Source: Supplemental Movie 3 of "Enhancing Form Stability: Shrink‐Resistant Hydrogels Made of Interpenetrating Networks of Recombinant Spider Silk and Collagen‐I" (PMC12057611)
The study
The authors mix a recombinant spider silk protein, eADF4(C16)-RGD, with rat tail collagen-I to make hydrogels, embed several cell types in them, and test how the gels and the cells behave.

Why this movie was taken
It is part of a drug test on engineered heart tissue. Human iPSC-derived cardiomyocytes (25 million cells per mL) were embedded in 25 µL drops of 10 mg/mL silk protein and 1.6 mg/mL collagen-I and kept free floating. On day 14 the tissues were recorded at baseline, after phenylephrine (50 µM, an adrenergic agonist), and then after verapamil (1 µM, a calcium channel inhibitor). The images are greyscale, apparently transmitted light, with no fluorescent marker. The condition is printed top left (Baseline in the first frame, Verapamil in the last; a phenylephrine part in between is expected but was not checked). The clock in seconds is top right, 0.00 in the first frame and 10.05 in the last; it may restart with each condition. Scale not given.

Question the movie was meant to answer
Does the tissue move, and does any movement differ between the conditions?

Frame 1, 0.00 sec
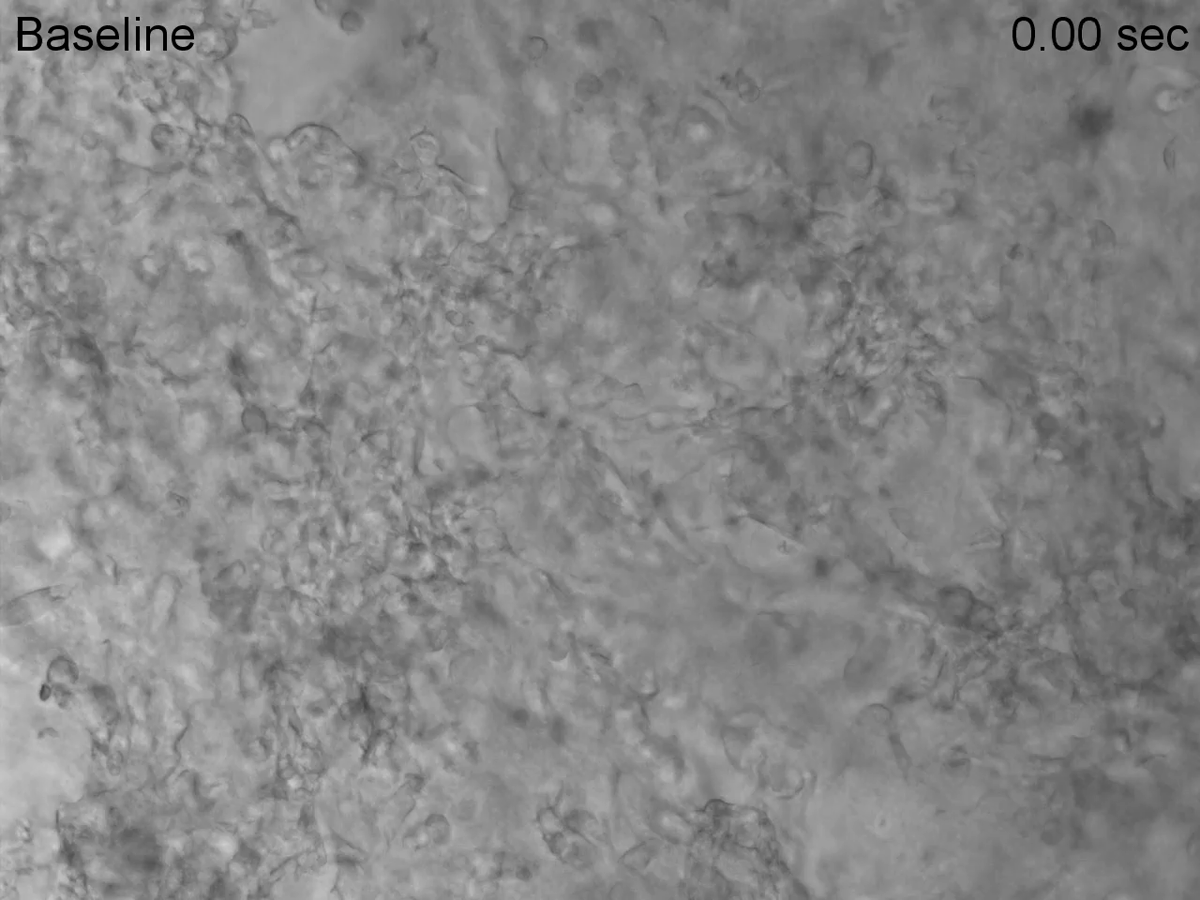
The cardiomyocytes here, derived from human iPSCs, have spent 14 days in a soft scaffold of spider silk protein and collagen-I, whose RGD and collagen sites can bind their integrins. In cardiomyocytes generally, each action potential opens L-type calcium channels, the entering calcium releases more from the sarcoplasmic reticulum, and the sarcomeres shorten until calcium is pumped away. iPSC-derived cells are usually immature enough to fire spontaneously, and gap junctions can spread that firing so that neighbours pull together. Because the drop floats free, contraction should show as cells and matrix displaced and then recoiling. Phenylephrine, mainly through α1-adrenergic receptors, Gq and IP3, would be expected to raise contractile force and perhaps rate; verapamil, by blocking L-type channels, should weaken or stop the beat.

At baseline the cells form a crowded, uneven network: dense clusters of rounded and irregular cells are joined by elongated, strand-like profiles, with smoother, cell-poor gel between them. Some spread cells have probably attached to the matrix, while isolated round bodies near the gel-rich areas may be poorly attached or dying cells. Without a marker, neither sarcomeres nor junctions can be identified, and one still cannot show whether this tissue is beating, resting or mid-contraction.

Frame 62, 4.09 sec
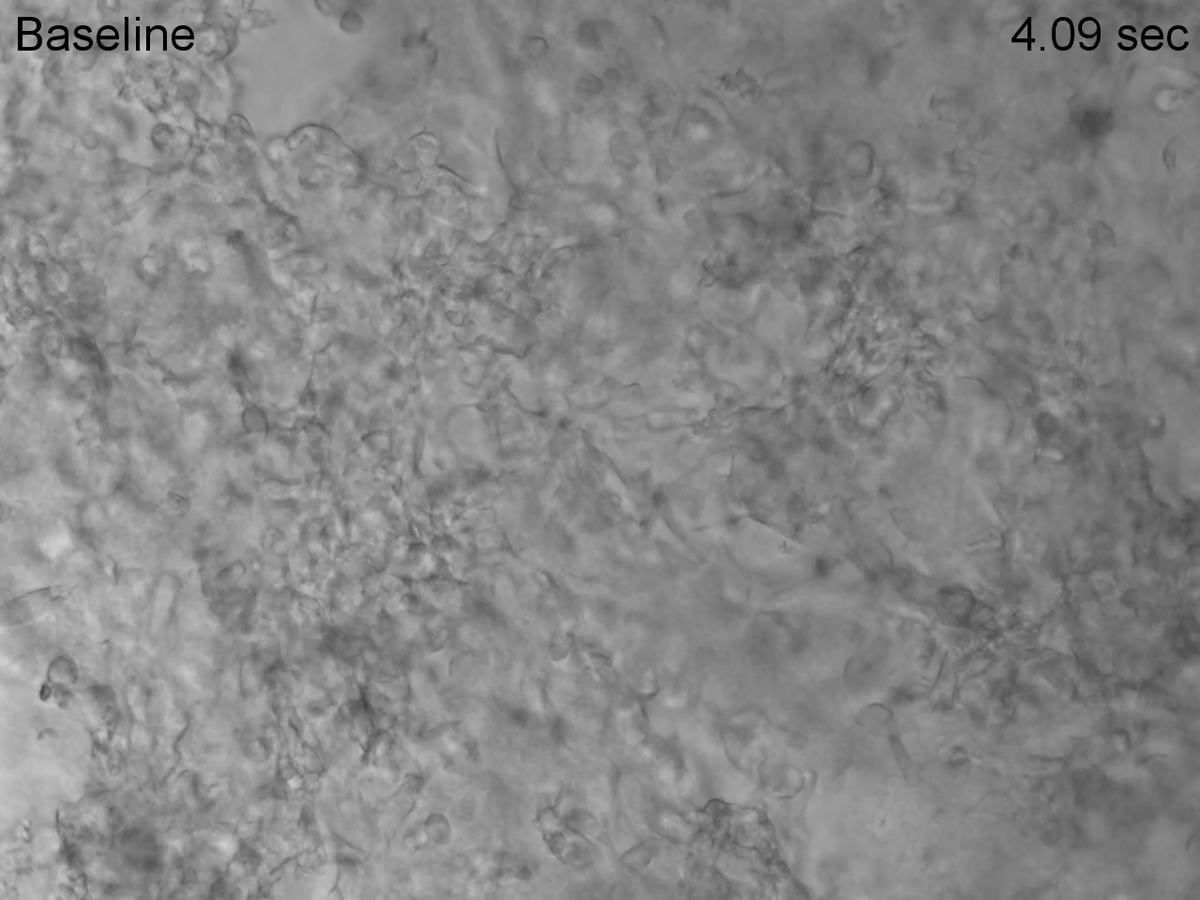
The tissue is beating: from about 1.3 seconds the cardiomyocytes pulled a large part of the network together, were most drawn in at 2.2–2.3 seconds, began to recoil by 2.35 and had recovered about four-fifths of the way by 2.75. Cells beside the gel-rich margin swept toward the interior, while those on the far side shifted about half as far in the same direction, so the tissue between them shortened as well as being carried along. Some profiles also changed focus, probably because the free-floating drop moved in depth.

The pull and recoil argue against drift or cell migration. Cells and the gel between them moved together, probably because many cells fired nearly in unison and passed force through cell contacts and matrix. Shortening took almost a second and recoil was faster at first, then slow, with only a few percent of the pull left at 3.42; calcium reuptake and cross-bridge detachment, followed by viscous settling of cells and gel, would give this course.

The current frame nearly matches the first, so both show tissue near rest. This is the only beat in the first 4.1 seconds, so the rhythm is slow, but one beat gives no rate.

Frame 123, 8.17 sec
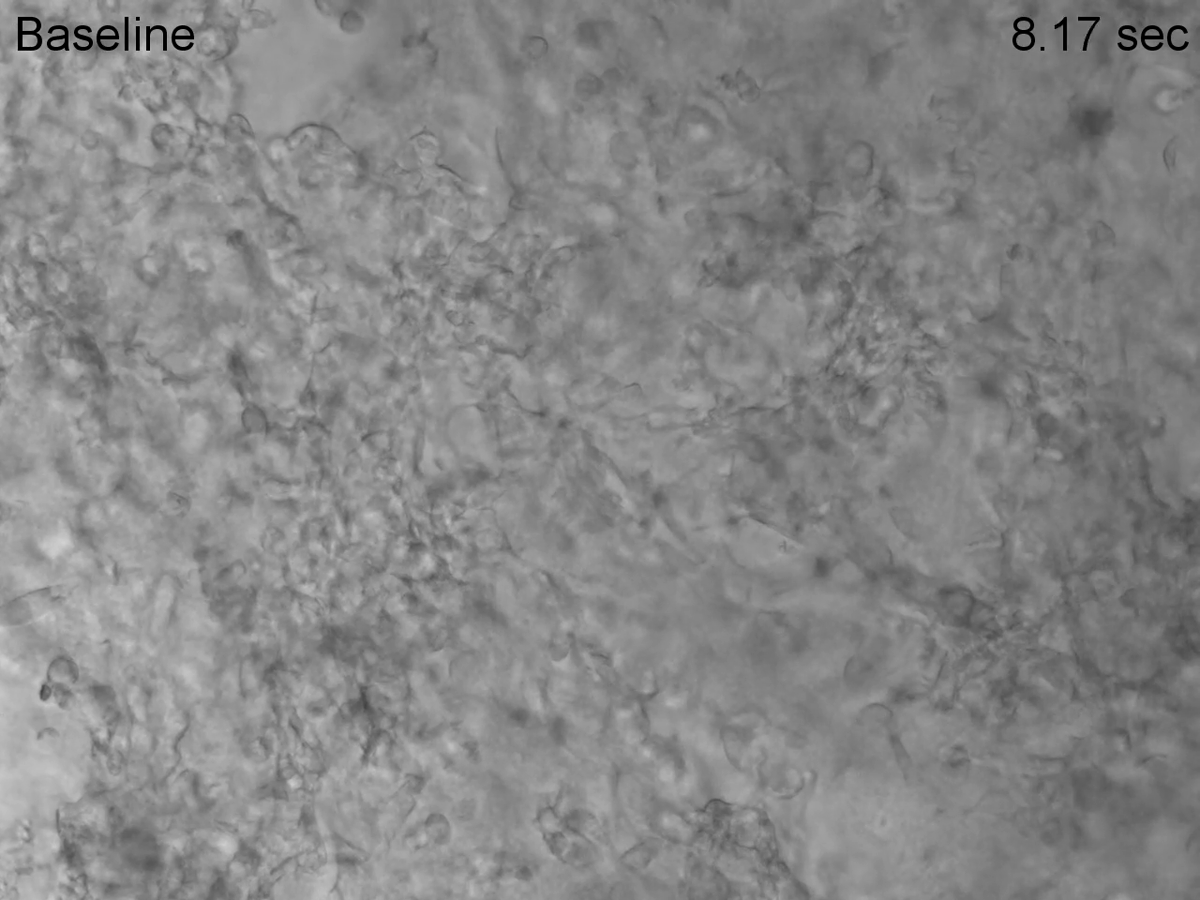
The cardiomyocytes contracted together again and recovered, so the tissue is beating repeatedly. The network rested through about 5.3 seconds, was already moving inward at 5.36, was most drawn in at 6.2–6.3 and began to recoil by 6.37. By 6.83 about an eighth of the pull remained, and by 7.50 only a trace. Cells beside the gel-rich margin again swept inward about twice as far as those on the far side, carrying previously hidden cells into view.

The same path, extent and timing as the first beat suggest a stable arrangement of coupled cells and matrix, with the softer or less anchored margin probably moving most. The nearly exact return shows that the gel and its attachments recoil without visible lasting deformation.

The two onsets are about 4.1 seconds apart, giving a provisional baseline of about 15 beats per minute with no beat between them. Each pull lasts about a second from onset to recoil, a long contraction that probably reflects slow calcium release and a long action potential, although neither was measured. Slow spontaneous firing of immature cells probably sets the pace; no pacing is described.

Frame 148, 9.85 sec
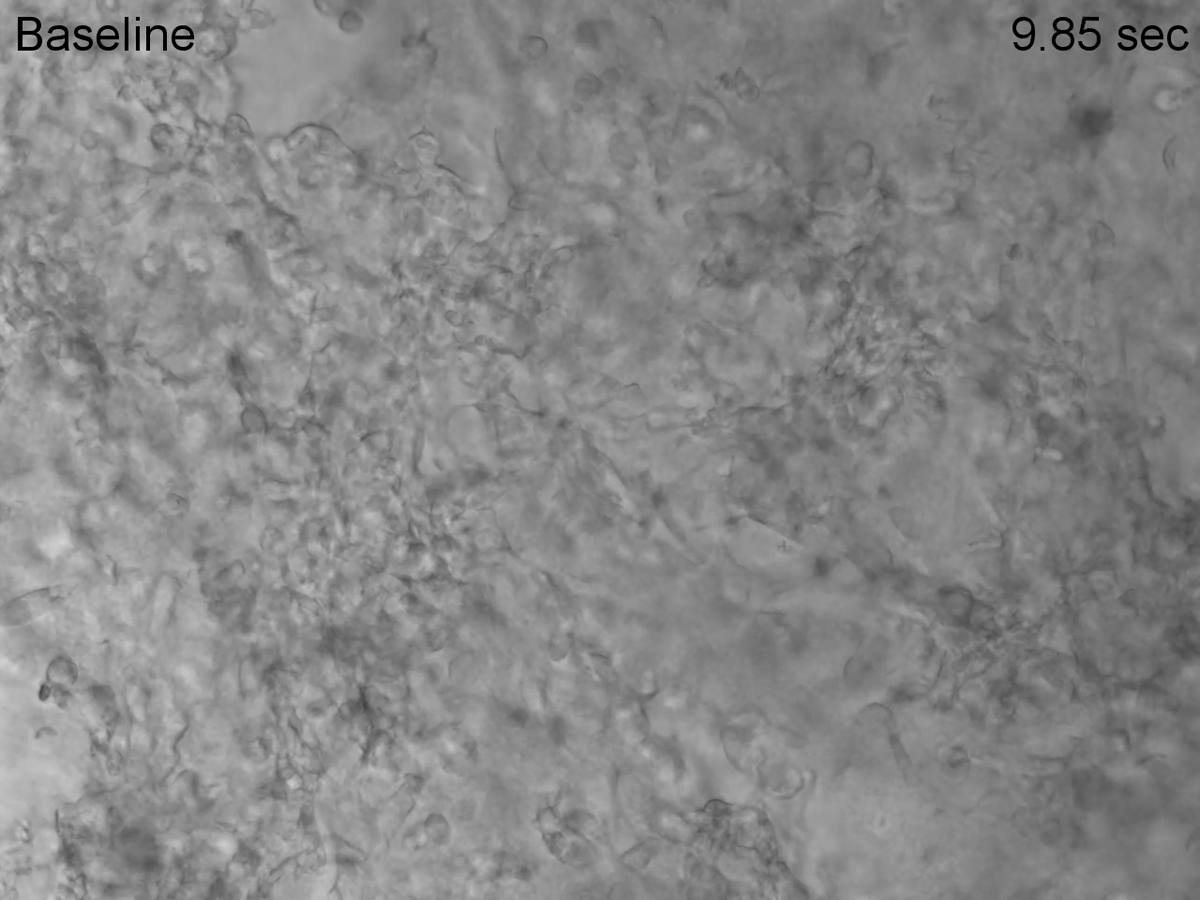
The tissue stays relaxed throughout this interval, in the pause between beats. Clusters, strands and the loose cells by the gel-rich margin hold their places from 8.17 to 9.85 seconds, with no twitch.

Calcium in the cardiomyocytes is presumably low and their sarcomeres relaxed, but a still tissue need not be electrically silent. In immature iPSC-derived cells generally, weak inward-rectifier potassium current and inward pacemaker currents, together with calcium cycling, let the membrane drift toward threshold between beats; such a drift may be running here unseen.

The steady resting shape also argues against slow creep of the gel over this period. The last pull began at about 5.3 seconds and no new one has come by 9.85, so this cycle lasts at least 4.5 seconds, or at most about 13 beats per minute. It is already longer than the first cycle of about 4.1 seconds, so the slow baseline rhythm is not strictly regular, and 15 per minute probably overstates it slightly.

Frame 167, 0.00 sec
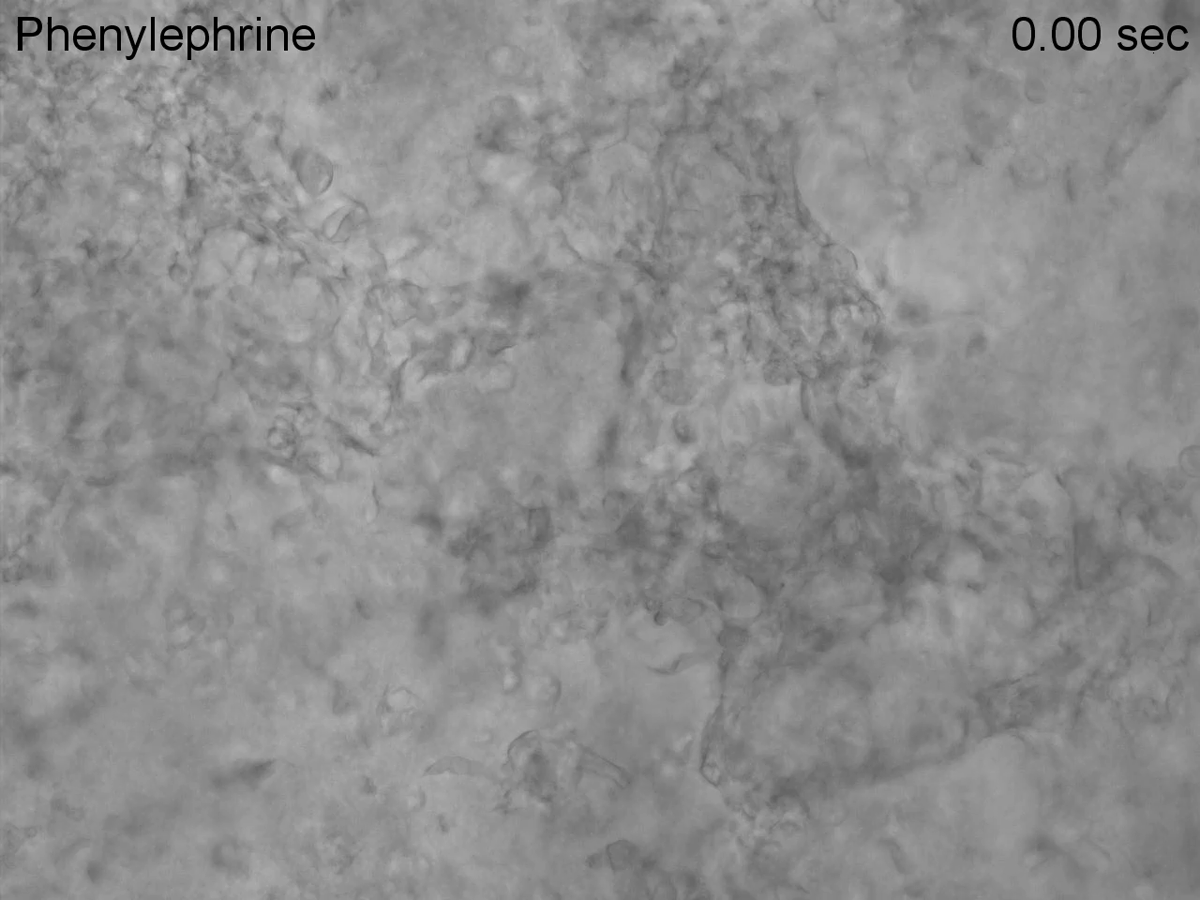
The baseline recording ends with the cardiomyocytes still relaxed at 10.05 seconds, stretching the last cycle to at least 4.7 seconds, or at most about 13 beats per minute. The next recording is of phenylephrine-treated tissue, but none of the earlier clusters or loose cells can be recognised, so this is another region, depth or drop. The new arrangement is therefore not a drug effect. Here, dense cell clusters and strand-like bands border broad cell-poor pockets of gel, probably giving force a less even path through the tissue.

One frame cannot show whether these cells are beating or in which phase. Beyond the Gq route, 50 µM phenylephrine may also stimulate β-adrenergic receptors, which would raise cAMP and speed pacemaking and calcium reuptake. In atrial-like iPSC-derived cardiomyocytes, 10 µM phenylephrine enlarged the calcium transient by about 28% without changing its rise or decay time (PMC10150206), so a functional α1 route is possible here, but either could dominate. Beat interval will be the fairer comparison, because displacement also depends on local anchorage and cell density.

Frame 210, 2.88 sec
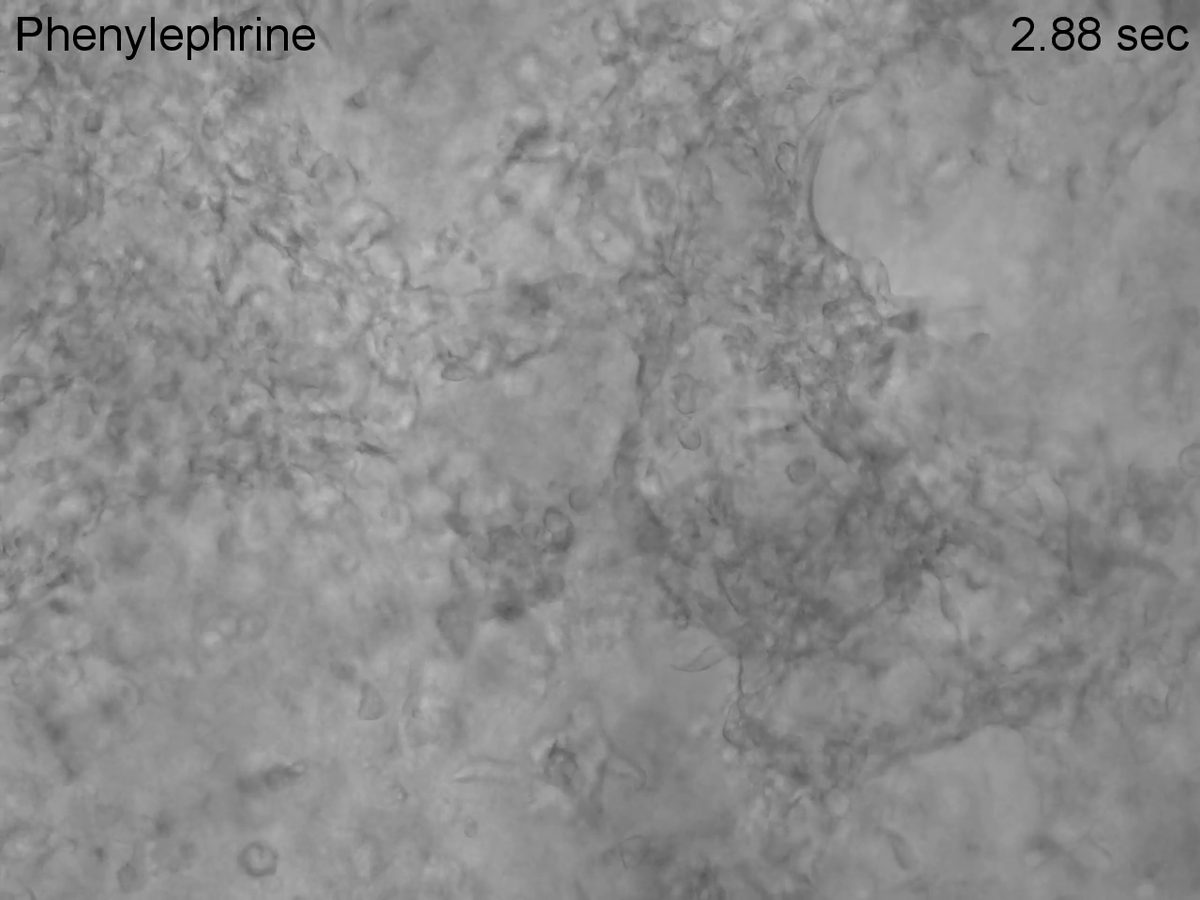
The cardiomyocytes beat twice in under 3 seconds with phenylephrine. From the resting shape at 0.47 seconds they began to pull at about 0.57, were most drawn in by 1.0, recoiling by 1.14 and almost recovered by 1.5; the next contraction began at about 2.35 and is at its height at 2.88. The dense cluster and loose cells below it move most, the central mesh about two-thirds as far and the far side hardly at all, along the same path both times, while the cluster also changes depth.

The onsets are about 1.8 seconds apart, suggesting roughly 33 beats per minute, about twice the baseline pace. Faster pacemaking through β-receptor cAMP or α1/Gq-driven calcium cycling could explain this, but one interval from a different region cannot prove a drug effect.

The contraction itself is also shorter: about 0.5 seconds from onset to recoil, against a full second at baseline, whereas recoil takes about 0.5 seconds in both. A shorter action potential and calcium transient at the faster rate would fit. Larger force cannot be judged from displacement. At 2.41 the cluster and mesh already move together, so activation looks nearly simultaneous.

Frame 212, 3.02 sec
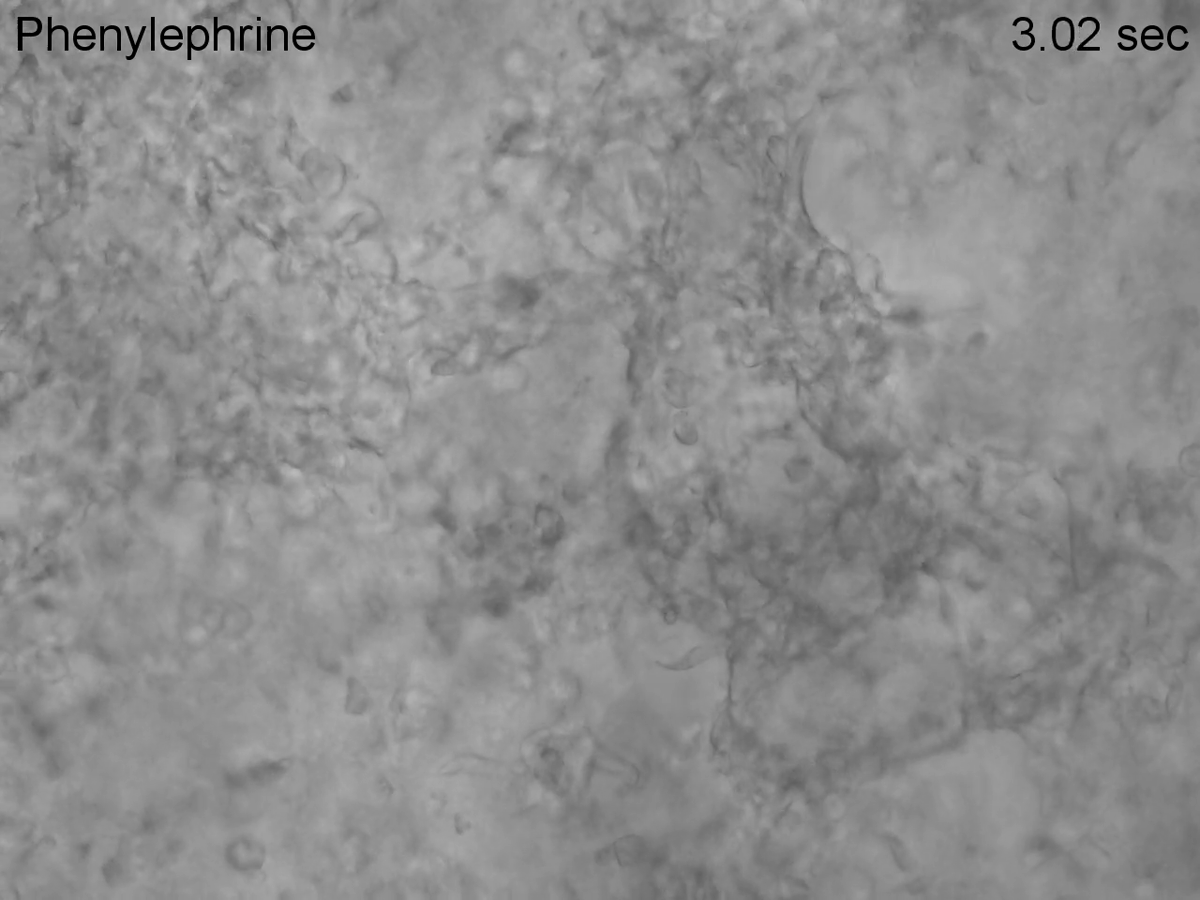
The cardiomyocytes have passed the peak of this beat and are relaxing. The network held nearly still from about 2.75 to 2.88 seconds, began to recoil by 2.95 and had undone almost half of the pull by 3.02. The dense cluster and loose cells on its side moved outward the most, the central strands less, and the far side hardly at all, so the tissue as a whole lengthened. That gradient argues against simple drift of the drop, although some profiles also changed focus as the tissue moved in depth.

A brief hold before rapid recoil would fit sarcomeres keeping their tension until enough calcium is cleared. SERCA and sodium–calcium exchange would then lower calcium, cross-bridges would detach, and the stretched gel would help return cells to their resting places. β-receptor signalling could speed this through phospholamban, but such a short stretch cannot show it. The previous recoil began about 1.8 seconds earlier, the same spacing as the onsets, so relaxation keeps step with activation.

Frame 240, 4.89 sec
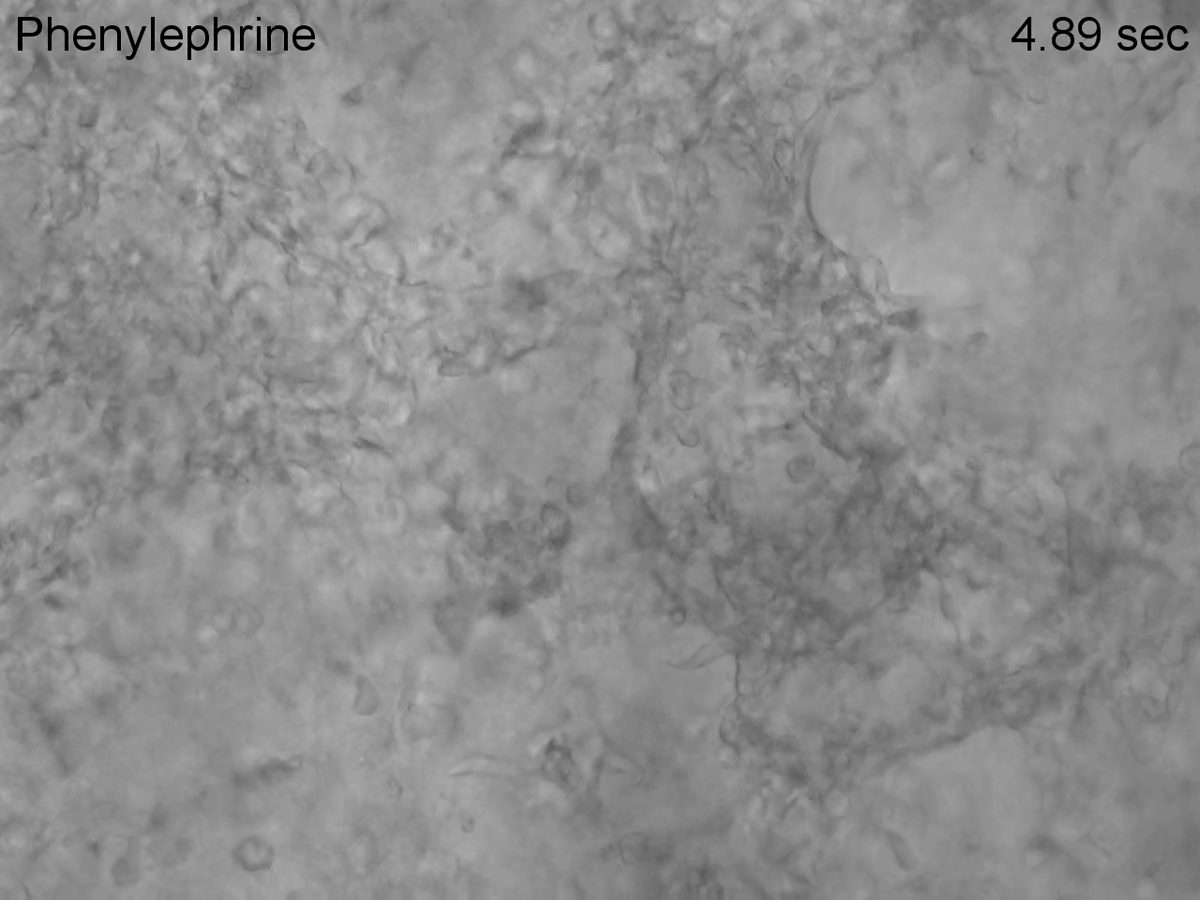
The cardiomyocytes completed the relaxation under way at 3.02 seconds, rested, and beat again. Nearly nine-tenths of the pull was undone by 3.35 seconds, which confirms the recoil inferred earlier; slow settling ended near 3.9, and the resting shape held to about 4.25. The third contraction began at about 4.3 seconds, was most drawn in by about 4.8, and at 4.89 has just begun to relax. The dense cluster again moved most and changed depth, with the central strands following the same path.

This contraction began about 1.9 seconds after the second, so two similar intervals now support roughly 31–33 beats per minute and a fairly regular rhythm. The quiet phase lasted about 0.9 seconds after near-complete recoil, against at least 2.5 seconds between baseline beats, so a shorter pause accounts for most of the faster pace and the shorter contraction for the rest. That would fit quicker pacemaker depolarization or earlier spontaneous calcium release, both of which adrenergic signalling can promote, though neither was measured, and the change of region and lack of a vehicle control still limit attribution to phenylephrine.

